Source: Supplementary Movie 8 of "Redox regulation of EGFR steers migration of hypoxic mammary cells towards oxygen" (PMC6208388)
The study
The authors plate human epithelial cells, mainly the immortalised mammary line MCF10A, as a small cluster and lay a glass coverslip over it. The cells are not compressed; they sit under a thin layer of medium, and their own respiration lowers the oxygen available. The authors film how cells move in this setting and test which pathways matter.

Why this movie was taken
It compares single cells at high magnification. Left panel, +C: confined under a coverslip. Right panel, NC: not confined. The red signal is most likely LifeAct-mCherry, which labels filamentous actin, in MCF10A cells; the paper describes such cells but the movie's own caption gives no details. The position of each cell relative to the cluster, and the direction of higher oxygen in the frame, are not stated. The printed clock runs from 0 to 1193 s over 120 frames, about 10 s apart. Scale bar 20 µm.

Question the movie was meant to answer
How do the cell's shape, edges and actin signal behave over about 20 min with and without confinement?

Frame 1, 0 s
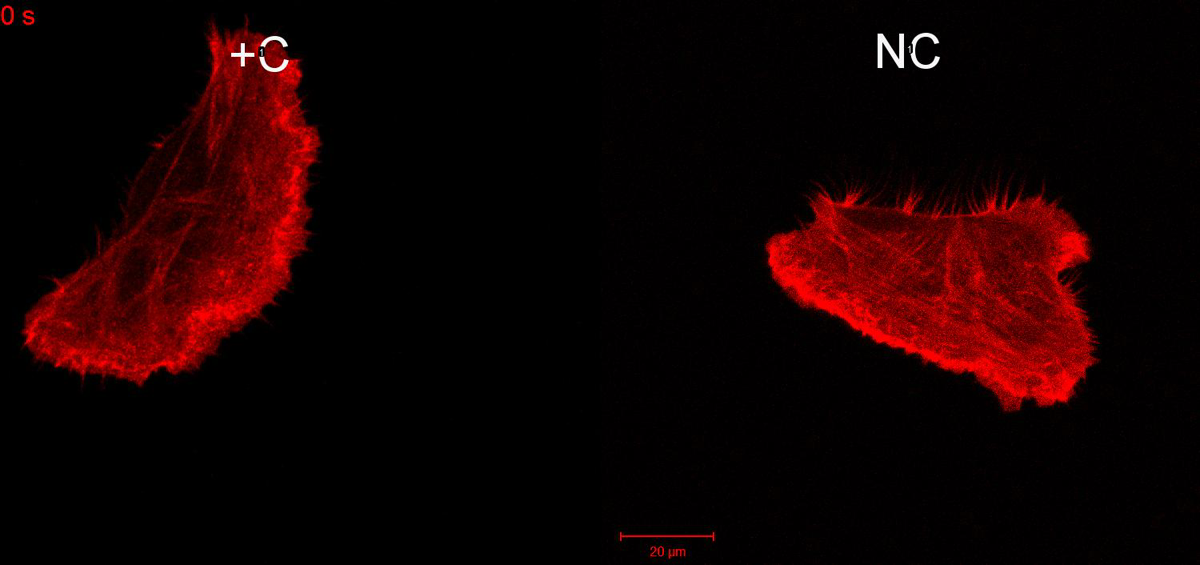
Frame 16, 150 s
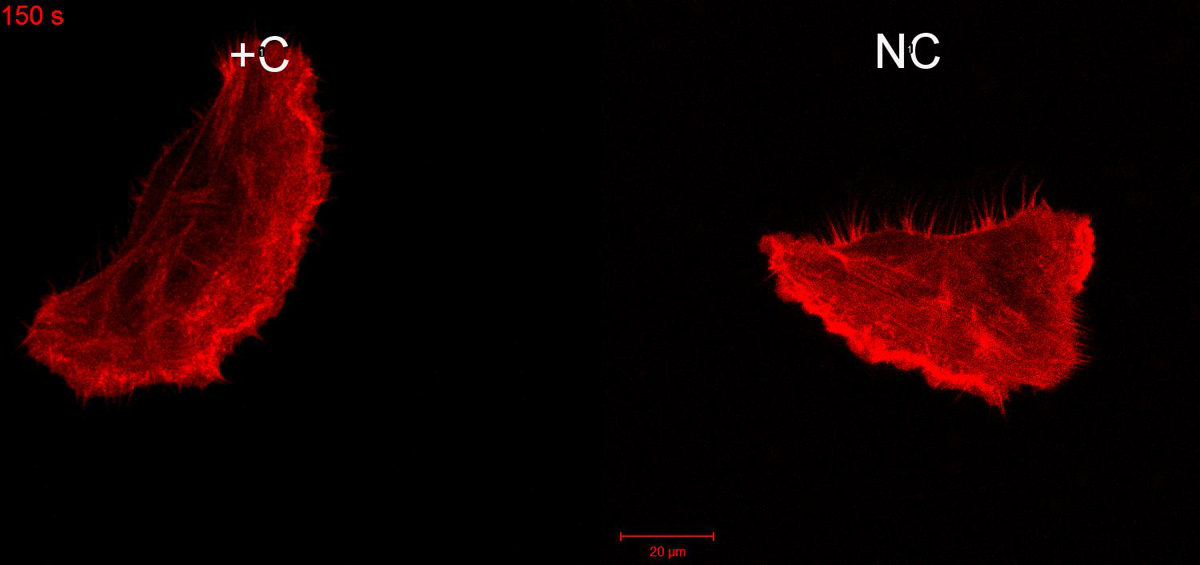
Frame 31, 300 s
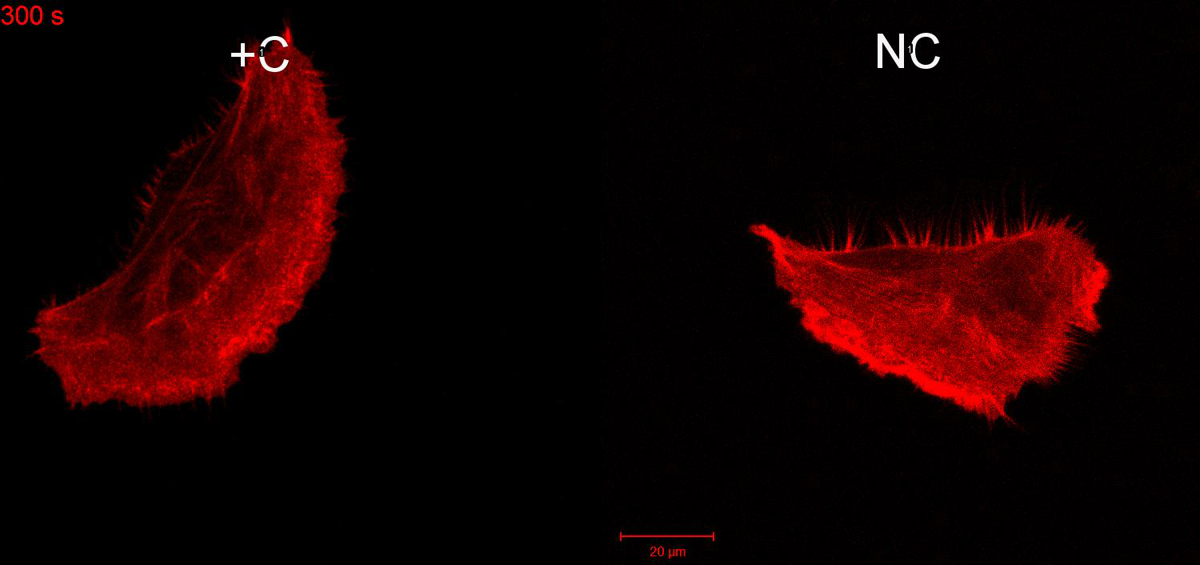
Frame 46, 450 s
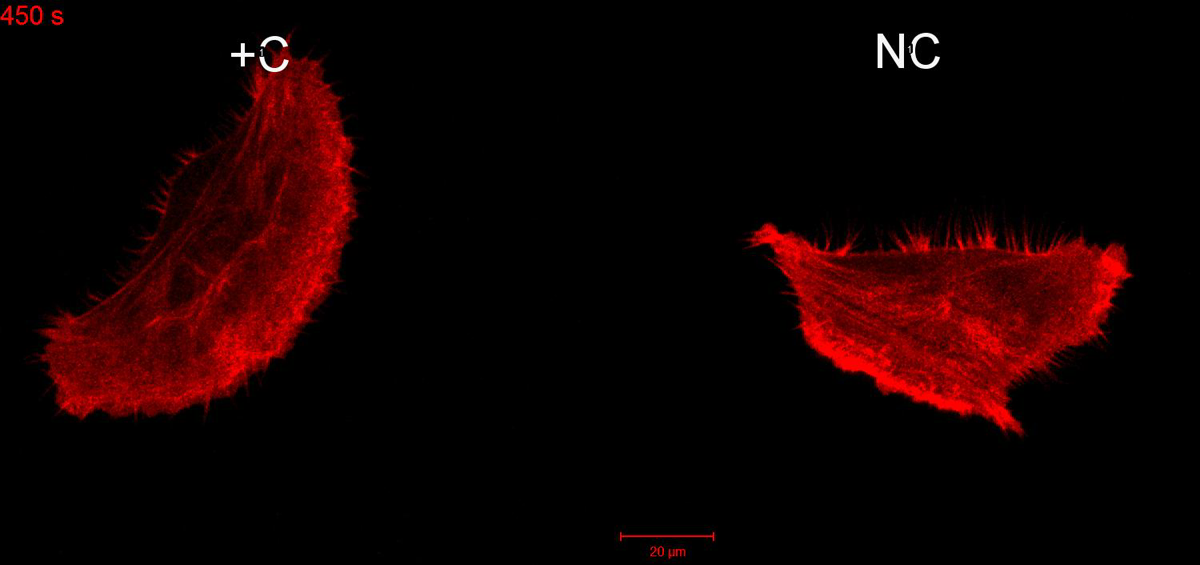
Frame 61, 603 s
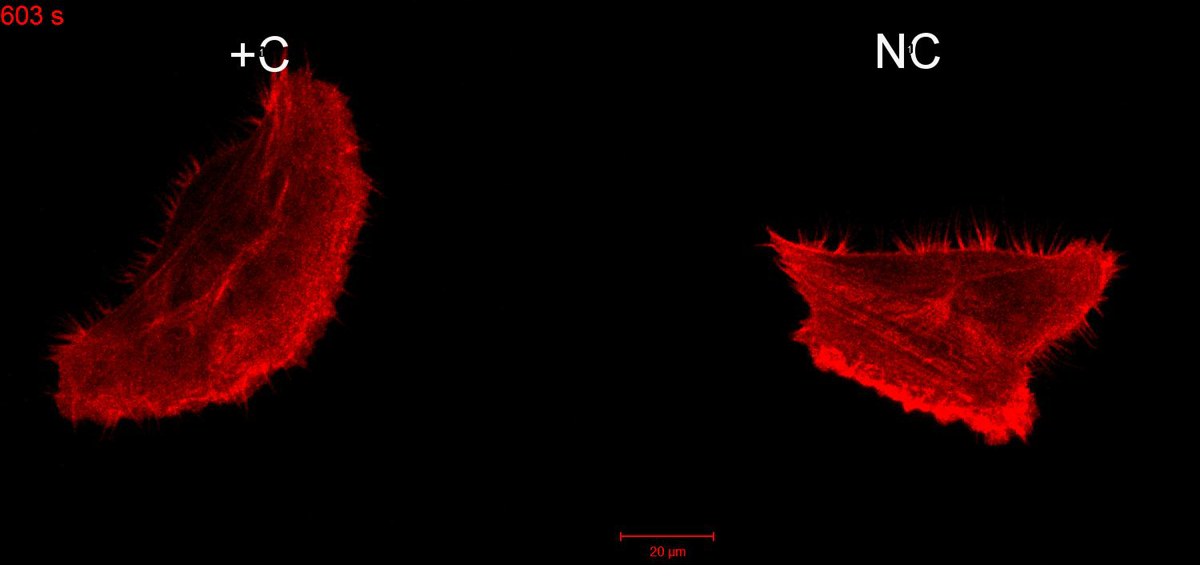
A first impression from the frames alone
An actin node stays at nearly the same place on the substrate for 20 min while the cell rebuilds around it. Seen: a short bright bundle is present at frame 1. It shrinks to a small focus, becomes star-like around frames 58-62, and ends as the apex of a bundle chevron. In the fixed close-up crop its position across the movie changes by only a few µm at most, while the cell swaps rear for front, loses its side lobe and tail and turns its long axis. The notes describe a stationary bundle only in the confined cell. Established: actin coupled to stable adhesions can stay fixed on the substrate while a cell moves over it. Inference: this node may be a long-lived mechanical anchor, with bundles to both fronts attached to it, which could explain why the cell centre moved only about 6 µm. It could instead be a perinuclear or dorsal actin structure that stays put because the nucleus does, or successive structures at the same place.

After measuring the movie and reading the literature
Slowly drifting actin knot inside a reshaping cell
In the one unconfined cell filmed, a bright knot of actin can be followed for 20 minutes while the cell changes shape, but it drifts about 5 µm, ends where it began relative to the cell's centre, and nothing tests whether it anchors the cell.

The anchor claim needs an adhesion marker, a nuclear dye in 3D and laser cutting. None exists here, so mechanism is untested; what follows concerns one node in one unconfined cell.

That cell rebuilds itself in 20 minutes. Its side lobe and tail go, a new front grows from the former upper rear, and only 48% of its first footprint is still covered at equal area. Inside it a bright actin focus can be followed throughout: in all sampled frames, as an unbroken kymograph line, never below 1.35 times its surroundings, and with patch correlation of 0.67-0.79 over 80 frames against a median of 0.10 elsewhere.

"Nearly the same place" needs narrowing. The focus drifts 5.4 µm, mostly while the nearby rear retracts. Over the whole film it is no steadier on the glass than relative to the cell's centre (rms 1.58 and 1.61 µm), and it ends only 1.2 µm from where it began relative to that centre. Only from frame 58 is it clearly steadier on the glass (0.47 against 1.49 µm). Nor is it one unchanged body: its first arm fades, a new one grows after about frame 60, the core dims near frame 95, and the smallest tracking template loses it. The second chevron leg comes from another bundle.

Quiet actin is not unique to the node. From frame 58, 9 of 29 distinct trackable features in this cell move as little, 8 of 23 of them over 5 µm away; in the confined cell 9 of 39. Against calling it commonplace, over the full film only 2 of 10 in this cell do, though 12 of 19 do in the confined cell, which also has star-shaped foci. The two other movies opened show no actin.

The best-supported reading is a junction of actin bundles in a slow interior zone, coupled to the substrate at least later on, renewing its arms as the edges change. Coupling is inference. A nucleus-bound structure is less likely, since the main dark zone shifts 10-20 µm while the node moves about 4 µm, but the nucleus is unlabelled. Successive structures at one site remain possible.

The source paper uses the movie only for lamellipodia; Figs 1, 4, 5, 6 and 7 and the supplementary legends show no such node. Immobile adhesion-bound ventral stress fibres are already in print (PMC9120458), as are long-lived fibres that renew themselves (PMC8610420). What remains is a single illustrative case.

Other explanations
1. Nucleus-bound or dorsal structure (~0.15). For: it borders an actin-poor zone. Against: between frames 22 and 120 the main dark region moves from (276,1010) to either (254,918), 20 µm, or (288,965), 10 µm, while the node moves 3.9 µm over frames 21-120. No dye shows which dark zone, if any, is the nucleus.
2. Successive structures at one site (~0.15). For: arm replaced, core fades near frame 95, smallest template fails closure. Against: a focus in every frame; larger templates close within 0.5 µm.
3. Mechanical anchor that sets the centroid position (~0.04). For: bundles run towards both ends late; lab-frame stability after frame 58. Against: other equally slow features, whole-film tie between frames of reference, no causal test, 1 of 1 cell.
4. Artefact (<0.02): low saturation, cell edges move independently, no jump at frames 40-41.

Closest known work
PMC9120458 (opened, passages), nearest: ventral stress fibres joined to focal adhesions are immobile while dorsal cables and nucleus move. Same: quiet interior actin while other parts move. Differs: straight fibres, wound-edge cells, no star-shaped node.
PMC8610420 (opened, passages): Drosophila follicle-cell stress fibres, half-life 34 min, renew segments; front-forming adhesions stationary for a mean 13 min. Same: long-lived bundles that renew. Differs: tissue, straight fibres, steady migration.
PMC7877910 (opened, passages): cortical stress fibres form de novo, ~80% beneath the nucleus. Differs: assembly by myosin pulses, U2OS cells.
PMC5316839 (opened, passages): actin stars and asters at the base of HeLa cells. Same: star shape. Differs: ~1 µm scale, short recordings, during adhesion.
PMC5708734 (abstract only): sub-micrometre cortical actin nodes.
Left as new: only the single example of a node whose arms are replaced during a change of front; not found in six searches, which is a limited search.

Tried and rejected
Forward tracks from four points on the two frame-1 bundles stay separate lines, so which point is "the node" at frame 1 is a choice. Brightest-point centroid in a fixed box: rejected, the box forces a small answer. My first random-point control (20 of 37 NC points under 2 µm) used overlapping patches, many on the node's own neighbourhood; replaced by distinct features grouped by end point. That control is still weak over the whole film, with 13 of 175 NC points closing. Dark-region detection as nucleus: ambiguous. Saturation and the frame 40-41 change: checked, not the cause.

